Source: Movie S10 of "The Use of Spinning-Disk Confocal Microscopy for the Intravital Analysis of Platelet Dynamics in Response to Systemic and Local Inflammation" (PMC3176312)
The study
The authors develop ways to see platelets in living, anaesthetised mice by spinning-disk confocal microscopy, either with an injected fluorescent anti-CD49b antibody or with CD41-YFP transgenic mice, and film platelet behaviour in several tissues with and without LPS-induced inflammation.

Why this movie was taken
It shows the liver of a CD41-YFPki/+ mouse given LPS (1 mg/kg intravenously) 4 h before imaging; a separate movie shows an untreated mouse. Platelets carry no added label: a fraction of them (about 20% on average in this study) express YFP (green), so most platelets are invisible. The dimmer green is liver tissue autofluorescence. Neutrophils are labelled with Alexa Fluor 647 anti-Gr-1 (blue). Colour channels are captured one after another, so fast-moving objects may appear offset between colours. Single panel, 20×/0.70 objective, scale bar 20 µm. Frame interval and total duration are not stated; some frames are repeats.

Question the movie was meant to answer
How do individual YFP+ platelets behave in the liver vessels after LPS, where are they relative to neutrophils, and do they move or stay in place?

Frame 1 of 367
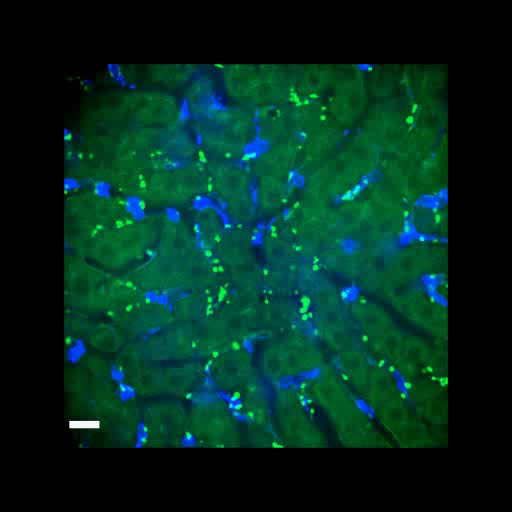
The liver's sinusoids, capillaries barely wider than a leukocyte, thread between plates of hepatocytes, whose autofluorescence leaves the vessels as darker branching channels. Several channels meet at mid-field. This could be an inlet from a portal branch or an outlet to a central vein; blood runs from the first to the second (PMC7067564), so only the direction of flow can tell which. Slow flow and a thin, fenestrated endothelium lined with Kupffer cells suit the liver to filtering blood, and normally most platelets pass through. LPS acts through TLR4 on endothelium, Kupffer cells, platelets and leukocytes; in septic rat liver, platelets adhere in sinusoids within 1 h and leukocyte interactions follow at 3–5 h (PMC1550823).

Four hours after LPS, the sinusoids already hold many Gr-1-labelled neutrophils, some rounded and others drawn out along the vessel, as expected of cells squeezed into or crawling through a narrow lumen. YFP+ platelets appear as single dots, short rows and clumps of several. Some touch neutrophils, but many lie along sinusoids with no labelled neutrophil beside them, so neutrophil contact cannot be the only thing placing them there, unless they are simply passing through. Because only about a fifth of platelets express YFP, the true load is probably several-fold higher, and apparent singles may belong to larger aggregates. One frame cannot separate adhesion from transit; persistence in the coming frames will.

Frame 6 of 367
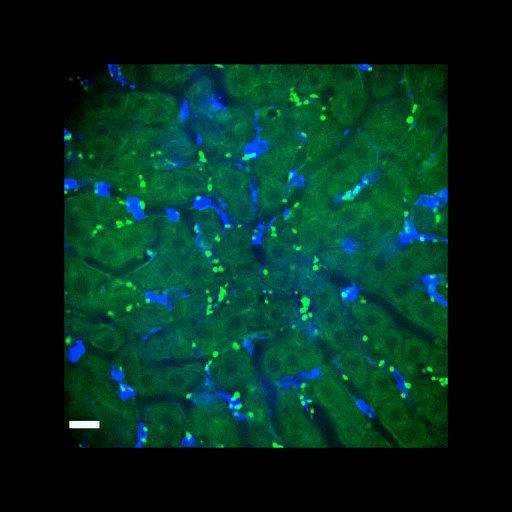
No platelet or neutrophil has visibly moved: every YFP+ dot, row and clump, and every Gr-1-labelled neutrophil, keeps its place and shape. This is not yet evidence of adhesion, because even single platelets in open channels are unchanged, and these frames may be repeats of one exposure.

The tissue detail is now clearer, through compression rather than any change in the liver. Hepatocytes show round, dim nuclei within their autofluorescent cytoplasm, and most YFP+ platelets lie along the sinusoids at the hepatocytes' edges. Several sinusoids, especially those running toward the lower right, have long stretches without labelled cells, so the visible platelets and neutrophils are unevenly spread. Those stretches are probably still perfused, though unlabelled platelets and red cells would not show there. Firm adhesion predicts that the same dots will hold still once new exposures arrive, whereas platelets in transit should vanish or shift.

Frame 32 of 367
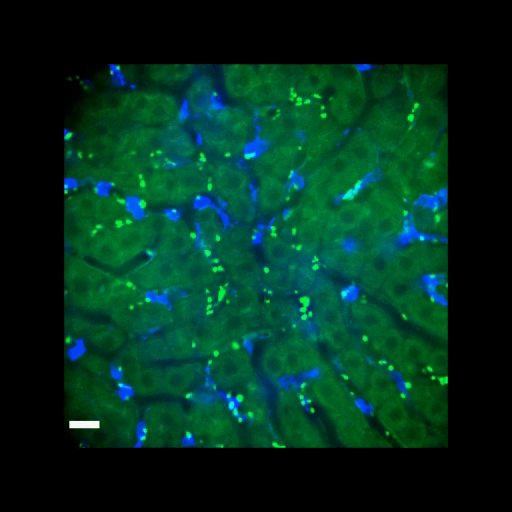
Platelets now separate into two behaviours: many are held in the sinusoids while others travel past them. The large mid-field clump, the rows beside it and several singles keep their places, whereas extra YFP+ platelets come and go in the open sinusoids toward the lower right, some smeared as they move. One of these sinusoids is especially telling: a single platelet stays put while others appear on either side of it, including beyond the neutrophil lodged downstream. Blood is therefore probably still passing, so that platelet is likely adherent rather than stranded in a stopped vessel, and the neutrophil does not seal the lumen. This supports the earlier guess that the sparsely labelled channels are perfused.

Holding is not always lasting, as a few dots near the converging channels are gone, through detachment or a slight focus shift. Neutrophils barely move. Some held platelets touch them, but others do not, so the latter probably bind endothelium, Kupffer cells or unlabelled platelets.

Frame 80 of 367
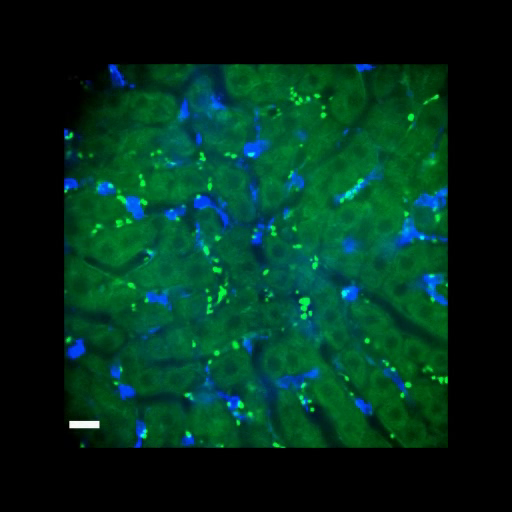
Platelets are exchanging on a mostly stationary framework: they gather at lodged neutrophils and partly leave again, while the neutrophils hardly shift. In the sinusoid left of the converging channels, YFP+ platelets build up between two neighbouring neutrophils, a curved chain replaces the single platelet on the far side of one of them, and both groups have shrunk by the current frame. A platelet pauses in the open lumen just beyond for two exposures, then is gone as another appears about 8 µm nearer that neutrophil, so it was probably carried away from the convergence and caught. Neutrophils narrowing the lumen may slow platelets enough for weak, reversible bonds; in other studies P-selectin–PSGL-1 and GPIb–Mac-1 serve this role, but simple crowding would look similar.

The next neutrophil along draws out toward the converging channels, against that likely direction of travel, so active protrusion fits better than drag by flow. A platelet held beside the hooked neutrophil leaves, strengthening detachment over focus drift, because its neighbours stay sharp. The mid-field clump and nearby rows persist without obvious growth, implying firmer attachment there, often without a labelled neutrophil.

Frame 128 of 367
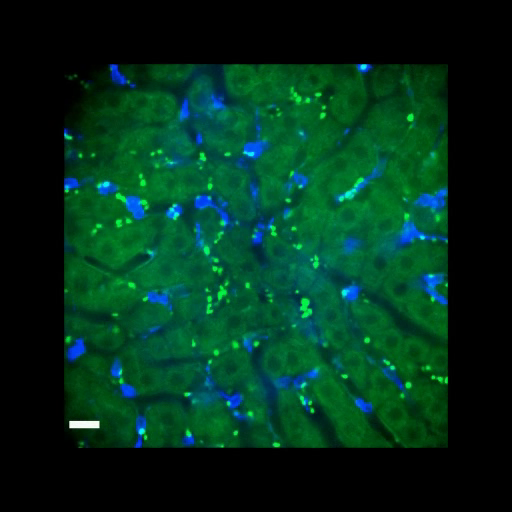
Platelet capture continues to turn over, with neutrophils gaining and losing platelets independently. The neutrophil that had drawn out toward the converging channels now rounds up almost in place, so a brief protrusion fits better than sustained crawling. YFP+ platelets accumulate on it and persist as a small cluster, arguing against chance overlap in passing. Lower in the field, another neutrophil holds a large platelet group for most of the interval, then loses most of it abruptly, with some platelets briefly seen farther along its tail. Flow probably broke a few shared bonds, releasing platelets together.

Some platelets show a third behaviour. An elongated dot, one platelet or two joined, had been held at the foot of the wide vessel below the convergence; it lets go and advances sideways in four successive steps of about 7 to 3 µm. This suggests repeated weak bonds rather than free flow. The mid-field clump and the row along the elongated neutrophil persist, while streaks in other sinusoids show continuing perfusion. LPS-exposed vessels therefore appear to hold platelets with different strengths, without general growth of aggregates.

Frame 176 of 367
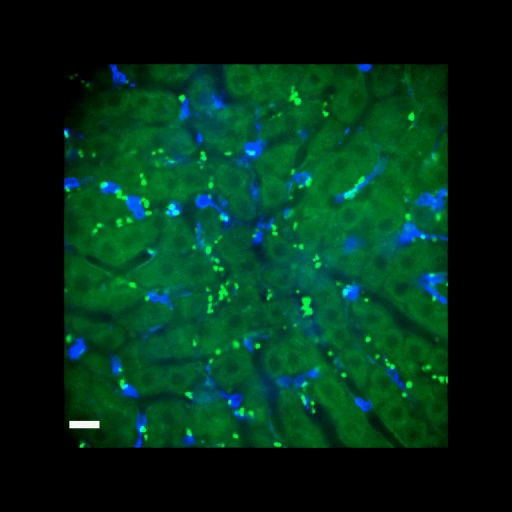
Platelets are moving along neutrophils as well as sticking to them. Beside the spindle-shaped neutrophil in the upper-left sinusoid, a YFP+ platelet appears at the near end, advances along the cell's side and reaches its far tip in steps that shorten from about 12 µm to 2 µm. If this is one platelet rather than several caught in turn, it is travelling far more slowly than the smeared platelets in open channels, probably by making and breaking bonds under flow. It moves away from the converging channels, which suits an inlet from a portal branch better than a central vein. The platelet creeping from below the convergence slows and comes to rest beside the bright group to its side, so stepwise travel can end in renewed holding.

The neutrophil up and to the right of the convergence gains a small platelet group along its outer side. Meanwhile, a row near the upper edge, without a labelled neutrophil, loses its outlying platelets and leaves a compact clump; detachment or local packing could explain this. The mid-field clump and most neutrophils stay put, so exchange still occurs around a stable adherent population.

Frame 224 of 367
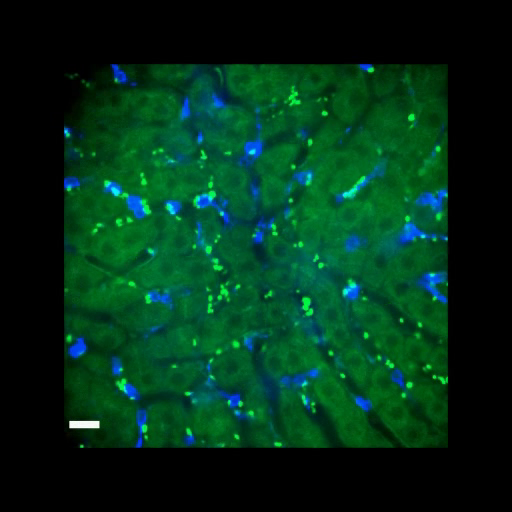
Lodged neutrophils are acting as renewable docking sites, and the clearest gain is on the hooked neutrophil. YFP+ platelets first sit along its tail and mostly clear; several then appear on its rounded body within a short step, persist, and by now partly ring it. Such rapid loading fits platelets arriving from blood or shifting along the cell better than platelets multiplying contacts in place, and its persistence argues for real adhesion. Platelets also collect between two neutrophils at lower left.

Release goes on in parallel: a platelet at the tip of the upper-left neutrophil edges away from it in steps of 4–5 µm, then disappears, as expected if bonds break one after another. An elongated neutrophil toward the lower right draws in and rounds up in place. In the wide sinusoid beside it, platelets advance along the channel in steps of about 3–7 µm with no neutrophil under them, so stepwise holding also occurs on the vessel wall. They move away from mid-field, as does another in the upper-right sinusoid. Blood therefore probably enters the field at its centre, as from a portal branch, and spreads outward. The clump near the upper edge loosens and branches, so its earlier compaction was reversible rather than firm consolidation.

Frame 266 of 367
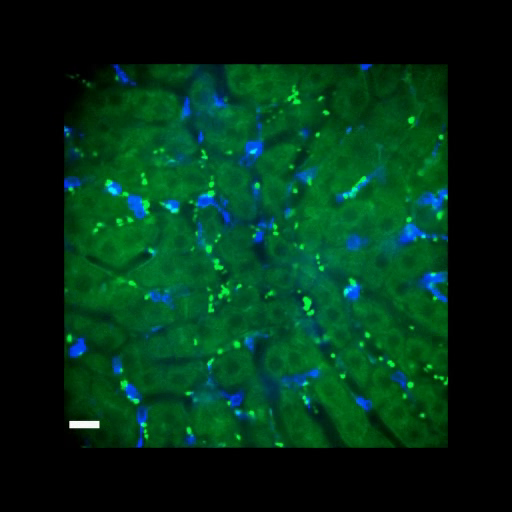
The hooked neutrophil is now unloading platelets, so the binding that built its partial ring was real but temporary. YFP+ platelets first shift off the rounded body into a clump at its outer end; the clump then breaks up. Several platelets briefly occupy the neutrophil's tail and clear, and a new chain of dots extends from its outer end into the adjoining sinusoid. Platelets probably release their bonds one by one and are carried into both branches, although fresh arrivals could contribute because individuals cannot be traced throughout. The pair on the neutrophil's upper side stays, so grip differs even across one cell.

The neighbouring neutrophil draws out away from the hooked cell while keeping its platelets, consistent with local deformation or early crawling. At lower left, the platelet group between two neutrophils thins as platelets appear farther along one of them, again suggesting stepwise movement over its surface. The mid-field clump, without a labelled neutrophil, persists with little growth.

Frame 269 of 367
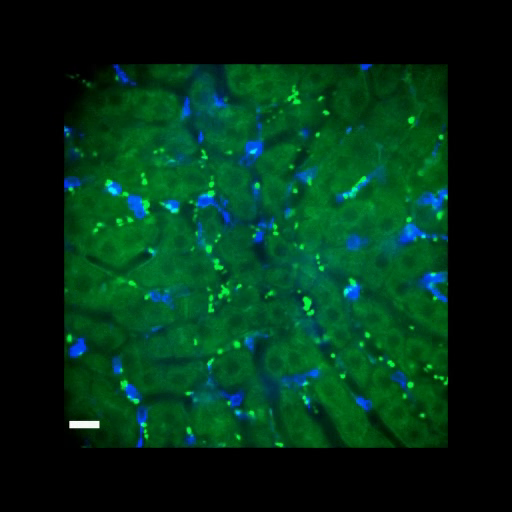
The platelets and neutrophils did not visibly change over this interval. The hooked neutrophil keeps the platelet pair on its upper side and the chain of YFP+ dots extending from its outer end, and the mid-field clump keeps its outline. Even the single platelets in the lower-right sinusoids, where dots have repeatedly come and gone, stay exactly where they were. Simultaneous arrest of adherent and passing platelets would require blood flow to stop across the whole field, so these are much more likely repeats of one exposure.

The stillness therefore says nothing new about how firmly any platelet is held, and it does not show that unloading from the hooked neutrophil has ended. The next new exposure can test that: if its platelets are still being released, the outer chain should thin or move on, whereas re-adhesion in the adjoining sinusoid would leave those dots in place.

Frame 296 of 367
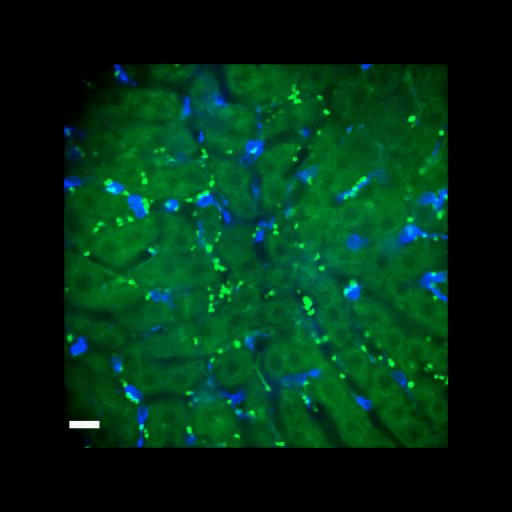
Platelets on lodged neutrophils are still being redistributed, most clearly at lower left. The YFP+ clump at one end of a neutrophil there shrinks abruptly to a few dots, while platelets on the same cell's far flank grow from a small pair into a short band. The neutrophil hardly moves, so some platelets have probably detached and been recaptured farther along it, although new arrivals from blood could give the same result.

The hooked neutrophil's outer chain thins, as continued release predicted, but platelets now also spread along its upper side toward that end, so it is exchanging platelets rather than simply emptying. Its neighbour rounds up again and loses platelets from its ends while one stays on its body; this favours local deformation over crawling.

A single platelet leaves the central sinusoid, and another appears as a streak in a wide channel near the lower edge, where earlier streaks had also passed, so flow there probably continues. The mid-field clump persists, without visible spread toward vessel occlusion.

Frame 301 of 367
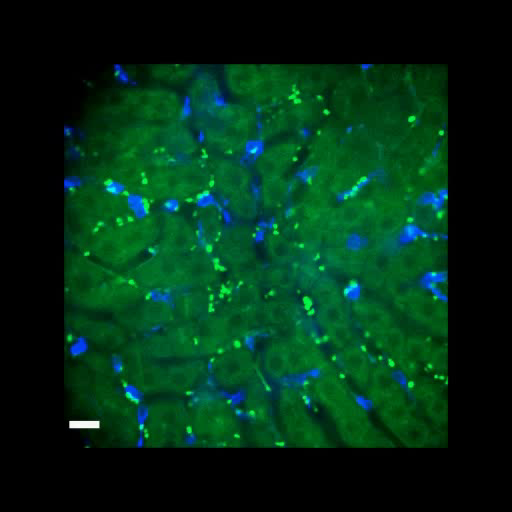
The platelets and neutrophils did not visibly change over this interval. YFP+ platelets keep their positions on the lower-left neutrophil and along the hooked neutrophil's upper side, and the mid-field clump and the row on the elongated neutrophil are also unchanged. The single platelets in the lower-right sinusoids, where transit was seen earlier, hold still too. Even the streaked platelet near the lower edge, read earlier as moving with flow, has not shifted. Bound and passing platelets would hardly all stop at once, so these are most likely repeats of one exposure rather than stopped blood flow, and the softer hepatocyte detail is compression.

The stillness therefore adds nothing about bond strength. The streak will be informative at the next new exposure: if it is gone, that platelet was probably in transit; if it stays, it is more likely an elongated or paired adherent platelet, and the earlier inference of flow in that channel would weaken.

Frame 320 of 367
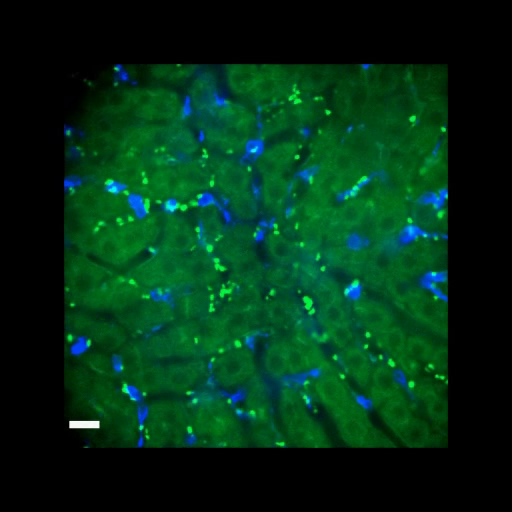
Platelets on the hooked neutrophil shift together toward its outer end and then span the sinusoid to its rounded neighbour. The upper side clears as a dense YFP+ clump forms at that end, stretches into a bridge, and loosens into a string of dots. Platelets now overlap the neighbour, and one lies beyond it. Flow probably drags loosely linked platelets from one neutrophil to the next, with invisible YFP-negative platelets perhaps joining them, although fresh arrivals could contribute. The movement again runs away from the converging channels, in line with the outward travel seen in other sinusoids and with blood entering at mid-field.

The streak near the lower edge vanished at the first new exposure, so it was most likely in transit and that channel is perfused. The lower-left neutrophil's flank band persists, then abruptly clears as platelets appear at its upper end and opposite side, showing continued exchange on a nearly stationary cell. The mid-field clump holds, so firm and reversible attachment still coexist.

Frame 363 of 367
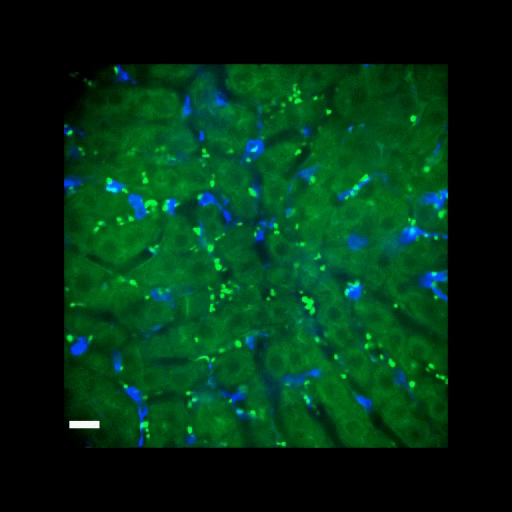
Platelets are relayed from one lodged neutrophil to the next. The YFP+ bridge leaving the hooked neutrophil first gathers on its rounded neighbour, then spans the next gap, and finally leaves a curved clump against the third neutrophil while the first gap largely clears. The neutrophils barely shift, so flow is probably carrying platelets away from the convergence, with each neutrophil catching them briefly, although fresh arrivals cannot be excluded.

Others apparently take a side branch: dots appear below the hooked neutrophil, then a compact group forms at the upper end of the slender neutrophil beneath it and persists, suggesting renewed adhesion. At lower left, platelets leave one neutrophil's upper end as a cluster appears along the neighbouring cell, again fitting release and recapture.

A new curved streak in a lower sinusoid probably marks a platelet in transit. The dense mid-field clump remains, so even late in the movie capture stays local and mostly reversible, without visible spread to occlusion.

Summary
In this liver, 4 h after LPS, neutrophils lodged in the sinusoids act as temporary platelet docking sites while blood still passes. The file shows 61 exposures, each repeated for about six frames; the real interval is unknown, so times are frame numbers. At frame 1, YFP+ platelets already lie singly, in rows and in clumps, with and without a labelled neutrophil beside them. By frame 32, held platelets separate from those passing through; streaks and changing dots show continued perfusion. From frames 80 to 227, platelets collect on neutrophils, leave, and creep in steps of roughly 2–12 µm along neutrophils and bare vessel walls. Where direction can be followed, they move away from mid-field, so blood probably enters there, as from a portal branch. The hooked neutrophil is partly ringed by frame 224 and unloads by 266; platelets bridge to its neighbour by 320 and reach a third neutrophil by 363. Of 24 neutrophils followed throughout, 20 shift by less than 5 µm, though many round or stretch. The mid-field clump persists without growth. Weak, reversible bonds under flow, plus a firmer subset, would explain this; the molecules were not tested.

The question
YFP+ platelets do both. Most stay: about nine in ten bright dots seen in one exposure are still there in the next, and about four in ten stay through 40 exposures, including the mid-field clump and the row along the elongated neutrophil, although fixed autofluorescent spots may be counted too. Others pass through, shift in steps, or attach and later leave. Many lie on or between neutrophils, but others are held where no labelled neutrophil is visible, so contact with one is not required. Passage is clear by frame 32, stepwise travel at 107–191 and 203–257, and exchange on neutrophils at 224–363. The unchanged frames 6, 269 and 301 are repeats. The study's movie of an untreated CD41-YFP mouse, measured the same way, has about a quarter as many bright dots (25 against 96 per exposure), of which two thirds rather than nine tenths remain in the next exposure, and about 3 neutrophils against 36. LPS therefore probably raises both, but this compares one field per condition. Without timing, speeds and dwell times cannot be measured, and most platelets are invisible.

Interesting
First, platelets appear to be handed along a chain of three neutrophils (frames 302–363). Neutrophils may slow and re-catch platelets, spreading interactions along a sinusoid. In the study's other LPS movies, platelets are described as flowing over neutrophils and tearing off their downstream edge, which fits. Confidence is moderate, because fresh arrivals could look similar. Faster imaging with sparse photoconverted platelets, with and without P-selectin or Mac-1 blockade, would test it.

Second, the mid-field clump endures while neutrophil-bound groups turn over. Its anchor may be a Kupffer cell, endothelium or fibrin. In the study's LPS movie with F4/80 label, about four in five held dots lie on Kupffer-cell signal, which covers about a third of the field, so a Kupffer cell is a good candidate. The persistence is clear; the anchor here is a guess. F4/80, von Willebrand factor and fibrin labels, followed by Kupffer-cell depletion or thrombin inhibition, would distinguish these.

Third, one neutrophil at lower left does travel: its body advances about 11 µm over the movie while a tail stays behind, closing the gap to its neighbour from about 18 µm to 3 µm. Slow, steady advance fits crawling better than passive deformation, whereas other cells stretch and round up in place. Confidence is high for the advance and moderate for its cause, because local flow there is unclear. Three-dimensional imaging with an actin reporter, a flow tracer and CD44 or Mac-1 blockade would help.

